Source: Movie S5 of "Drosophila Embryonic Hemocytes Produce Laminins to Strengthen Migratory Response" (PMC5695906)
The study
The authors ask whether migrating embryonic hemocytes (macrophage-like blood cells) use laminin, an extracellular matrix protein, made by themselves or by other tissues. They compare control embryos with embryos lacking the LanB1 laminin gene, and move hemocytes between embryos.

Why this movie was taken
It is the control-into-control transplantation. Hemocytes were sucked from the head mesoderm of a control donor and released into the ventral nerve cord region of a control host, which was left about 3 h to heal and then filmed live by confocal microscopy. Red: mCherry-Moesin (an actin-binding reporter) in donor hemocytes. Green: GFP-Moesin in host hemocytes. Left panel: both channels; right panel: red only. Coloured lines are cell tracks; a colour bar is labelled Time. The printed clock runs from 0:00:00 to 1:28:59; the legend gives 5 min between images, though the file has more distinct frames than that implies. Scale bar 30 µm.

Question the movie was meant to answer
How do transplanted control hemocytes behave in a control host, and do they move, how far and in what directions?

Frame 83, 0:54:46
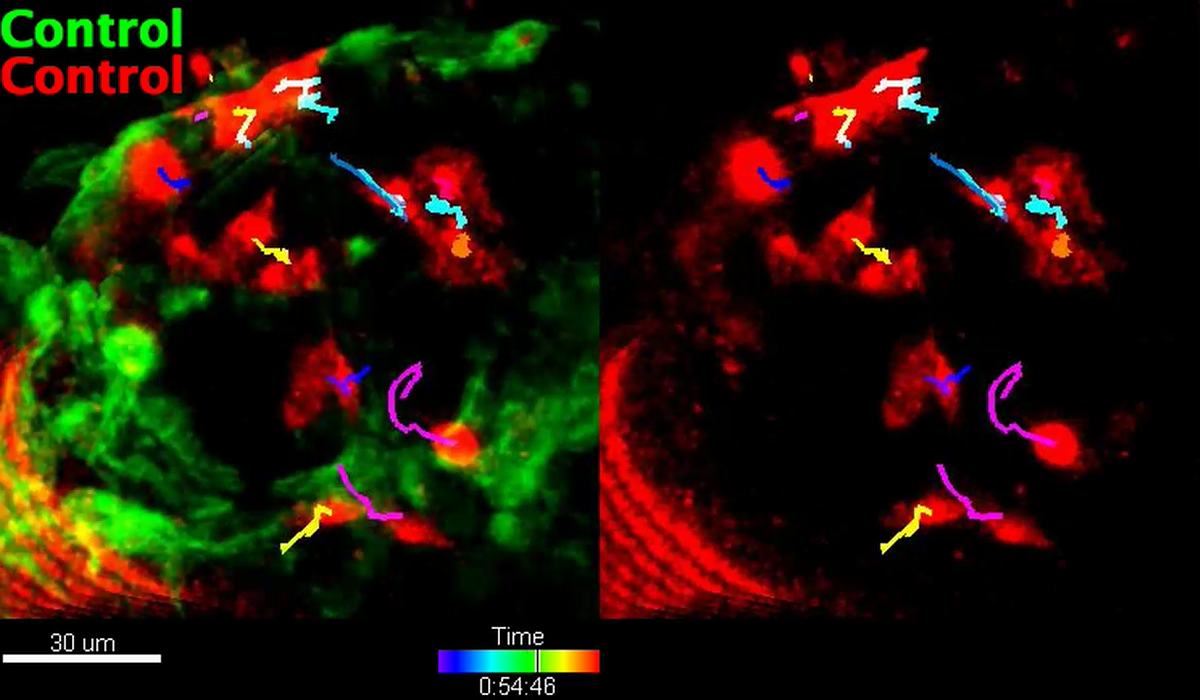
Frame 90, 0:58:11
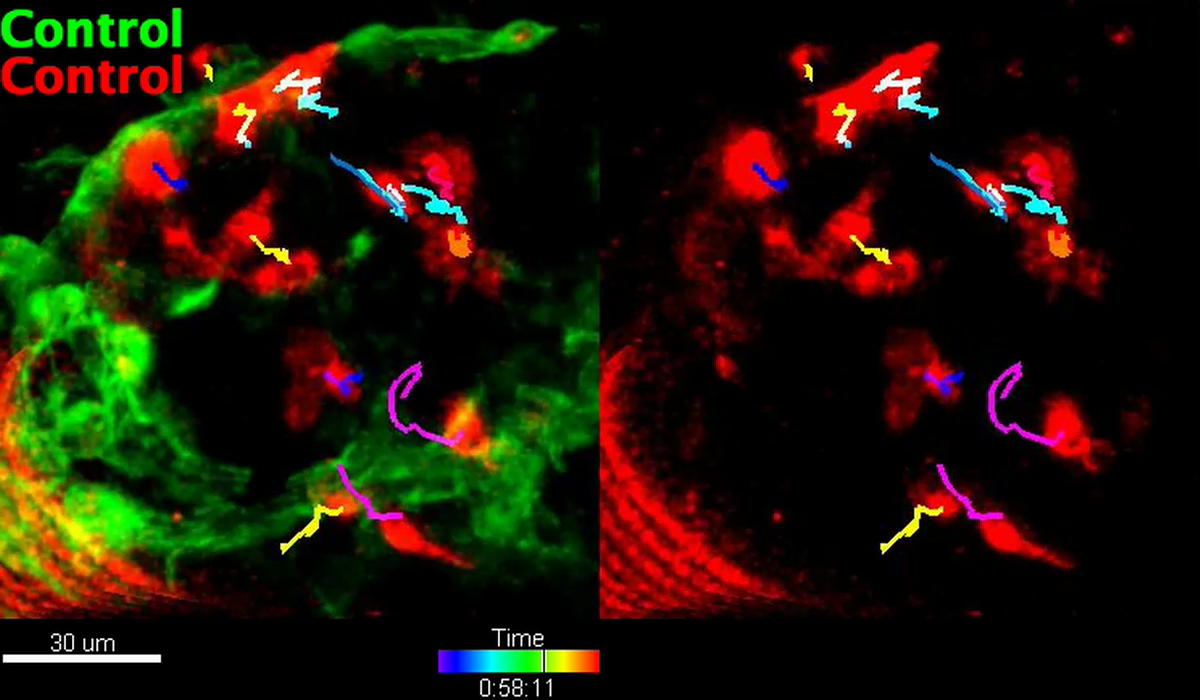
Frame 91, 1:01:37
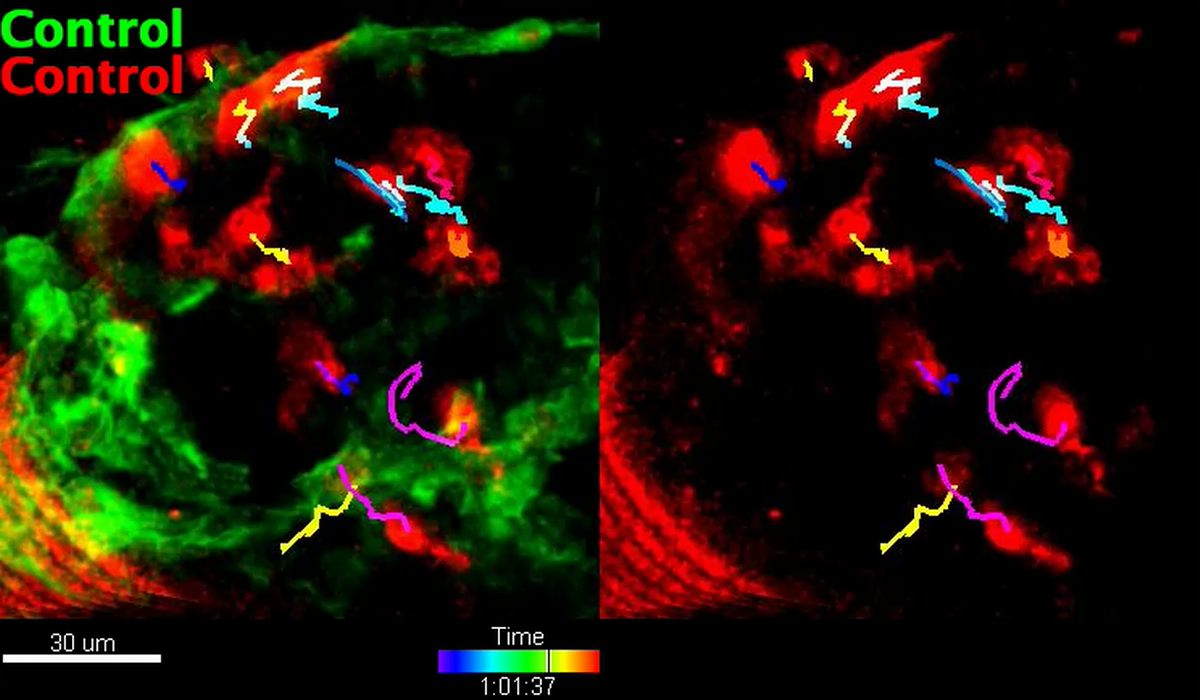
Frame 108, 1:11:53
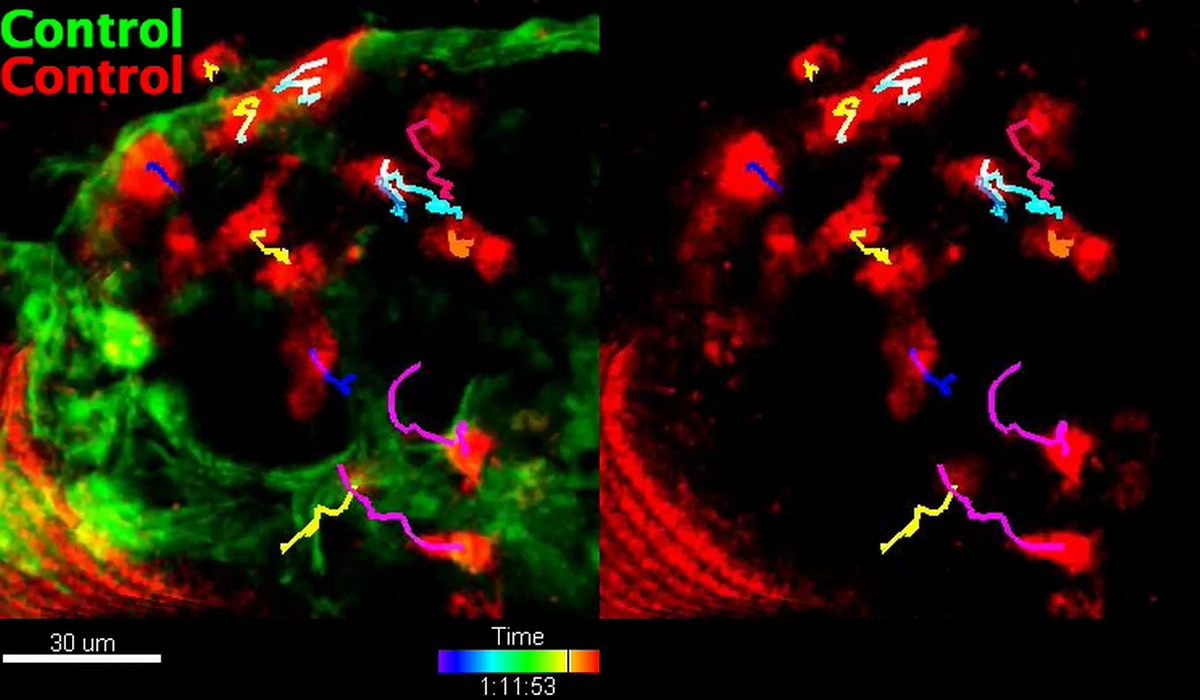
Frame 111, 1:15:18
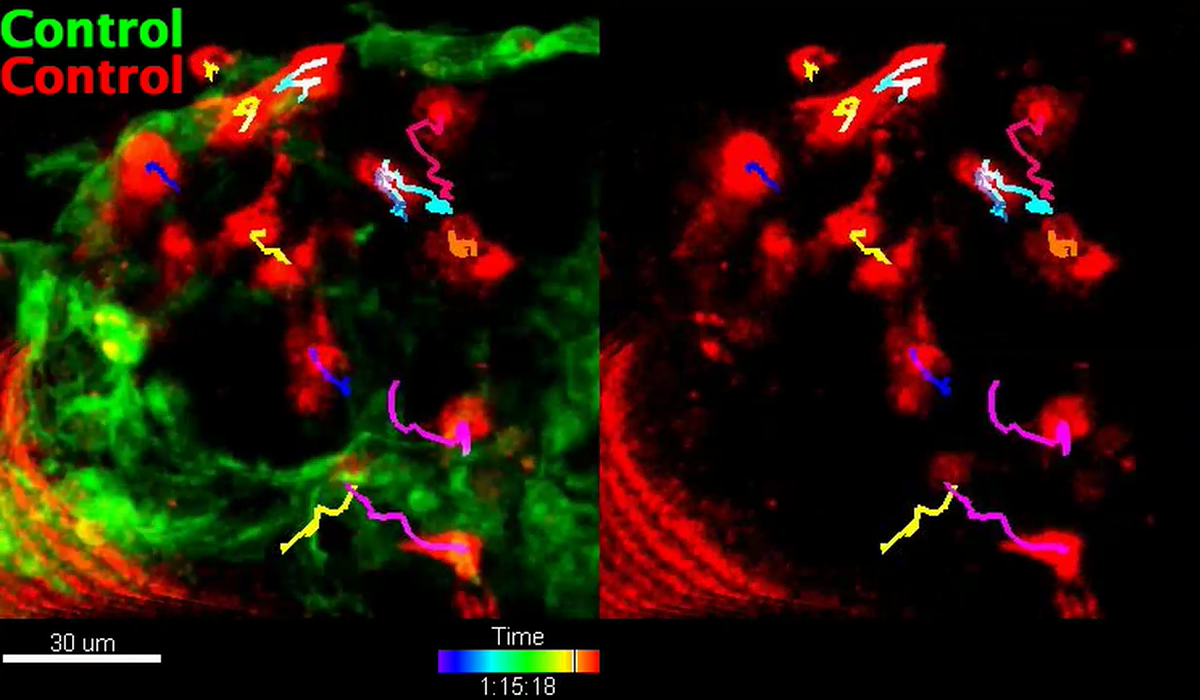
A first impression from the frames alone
A donor hemocyte withdraws along the line it had just travelled. Seen: after a nearly straight inward run (0:20:32 to 0:37:39) and a stay against other donors, the return part of the track lies on or within a few microns of the outward part, with both legs almost parallel, although open dark space lies to either side. Known: Drosophila hemocytes secrete basement membrane components, including laminin. Inference: the cell may re-use matrix it laid down on the way out, or a tissue groove or nerve-like substrate. This bears on the study because a self-made trail would be a local way for a cell's own laminin to guide it. One cell and one return cannot separate this from a still-attached tail being reeled in.

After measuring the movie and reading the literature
A blood cell backs partway out after contact
One transplanted fly blood cell ran about 19 µm into a group of others, stayed about 14 minutes and then came back roughly half way, a few µm to one side of its earlier line; the tight pair of 'parallel' track lines is a double-drawn outward run, the cause of the retreat was not tested, and nothing here points to a self-made trail.

What could not be tested comes first. The trail idea needs laminin imaged with the cell and path re-use counted in many cells, including mutant ones. This movie has neither. There is 1 cell and 1 return.

What is seen. The file holds 27 distinct images. The tight pair of blue and cyan lines that looks like an outward and a return leg is already there by image 9, while the cell is still going out. The lines are 0.7 µm apart and stay so to image 15. They are two tracker lines on one forward run, and Figure 2A' prints them too.

I filled in the drawn pixels and followed the red body. It went out about 19 µm by 37.6 min, stayed to about 51 min, and came back to about 10 µm by 65 min and 8 µm by 75 min, never reaching its start. Eighteen tracker settings agree. The return ran 1.4 to 3.5 µm from the outward path, for a cell about 5.4 µm wide. So the inner half was loosely retraced. Bodies merge in the clump, and a swap of cells is not excluded.

This overlap is not rare: 9% of all return directions, or 19% of those leading away from the neighbours, would do as well, and the cell was picked afterwards from about a dozen tracks.

Why it turned is untested. Contact repulsion, known in these cells (PMC4398973; Figure S3), is my leading guess at about 45%, because the cluster broke up at the same time. Between images 15 and 19 the lower neighbour's distance grew from 12.9 to 22.0 µm, and the return pointed 26 degrees from straight away from it. Three measurements go against this. The upper neighbour's distance did not change over those images (9.8 to 9.7 µm), so 1 of 2 neighbours fits. The return was 52 degrees from away-from-the-midpoint, worse than plain reversal at 19. And a 14 min stay is long: the paper's control contacts average 4.9 min, with none above 15. A random turn is a serious rival.

A tail being reeled in is unlikely: the start of the path is dark in images 8-17. No host hemocytes lie along it before the return.

For the trail idea, own-footprint following is known in culture (PMC8257581), but hemocyte laminin trails fluctuate within seconds in fly embryos (PMC5714436). Movie S4 shows reversals in both genotypes, too roughly tracked to compare.

Verdict: a real but partial return by one cell, made to look exact by a doubled line. It does not support a self-made trail.

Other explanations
Causes of the real partial return (rough shares with 45% repulsion): 
1. An ordinary random turn, about 25%. For: 9-19% of directions overlap as well, the cell was chosen afterwards from about a dozen tracks, and reversals occur in Movie S4. Against: timing with the break-up of the cluster. 
2. Cell swap in the clump, about 12%. For: bodies merge in images 11-16, three tracks converge by image 19, and masks merge with neighbours. Against: continuous following under all 18 settings, which cannot itself exclude a swap. 
3. Unlabelled tissue groove or other guide, about 10%. No host hemocyte signal beside the path before the return (green at or below 4.2 in images 0-14; later values include drawn track pixels and are not used). Unlabelled tissue is invisible. 
4. Re-use of self-laid matrix, about 5%. For: laminin trails exist and cultured cells follow footprints (PMC8257581). Against: half the path, up to 3.5 µm off, chance overlap 9-19%, and hemocyte laminin trails fluctuate within seconds in PMC5714436. Not tested here: no matrix is imaged. 
5. Still-attached tail reeled in, about 3%: first 6 µm dark in images 8-17; a strand below the display black level is not excluded. 
Separately, the doubled track line is SHOWN and accounts for the tight parallel pair, not for the body's return.

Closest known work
PMC4398973 (opened, passages) is nearest: Drosophila hemocytes collide, retract together and move apart. Same cell type; it images native two-cell collisions at high time resolution, while this is one transplanted cell in a clump, and only one of two neighbours separated during the main retreat. 
PMC8257581 (opened, passages): cultured cells retrieve their path through lasting footprints with fibronectin and laminin. Same idea as the first reader; different cells, on patterned substrates, with direct tests. 
PMC5714436 (opened, passages): in fly embryos hemocyte laminin halos and trails fluctuate within seconds, while collagen IV is locally deposited and matches hemocyte footprints. 
PMC5695906 (source): contact repulsion and laminin trails. 
Left as new: nothing established; only that one transplanted cell partly reversed after a long contact.

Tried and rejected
Drift as the cause: too small. Reading outward and return legs from the drawn lines: the close pair predates the return. My first wording that all neighbours separated as the cell left: withdrawn, since the upper neighbour's distance was flat at images 15-19. Attached tail: not seen. Angle histograms of control and LanB1 halves of Movie S4 (control more reversed legs): not used, because legs within a cell are not independent and several tracks are wrong. If taken at face value that difference would favour laminin-dependent reversal, so it is stated here. Cell size at images 9, 16, 17: mask merged with neighbours. Green beside the path at images 17 and 19: contains drawn lines. Searches for hemocyte path re-use: no paper reporting it found.

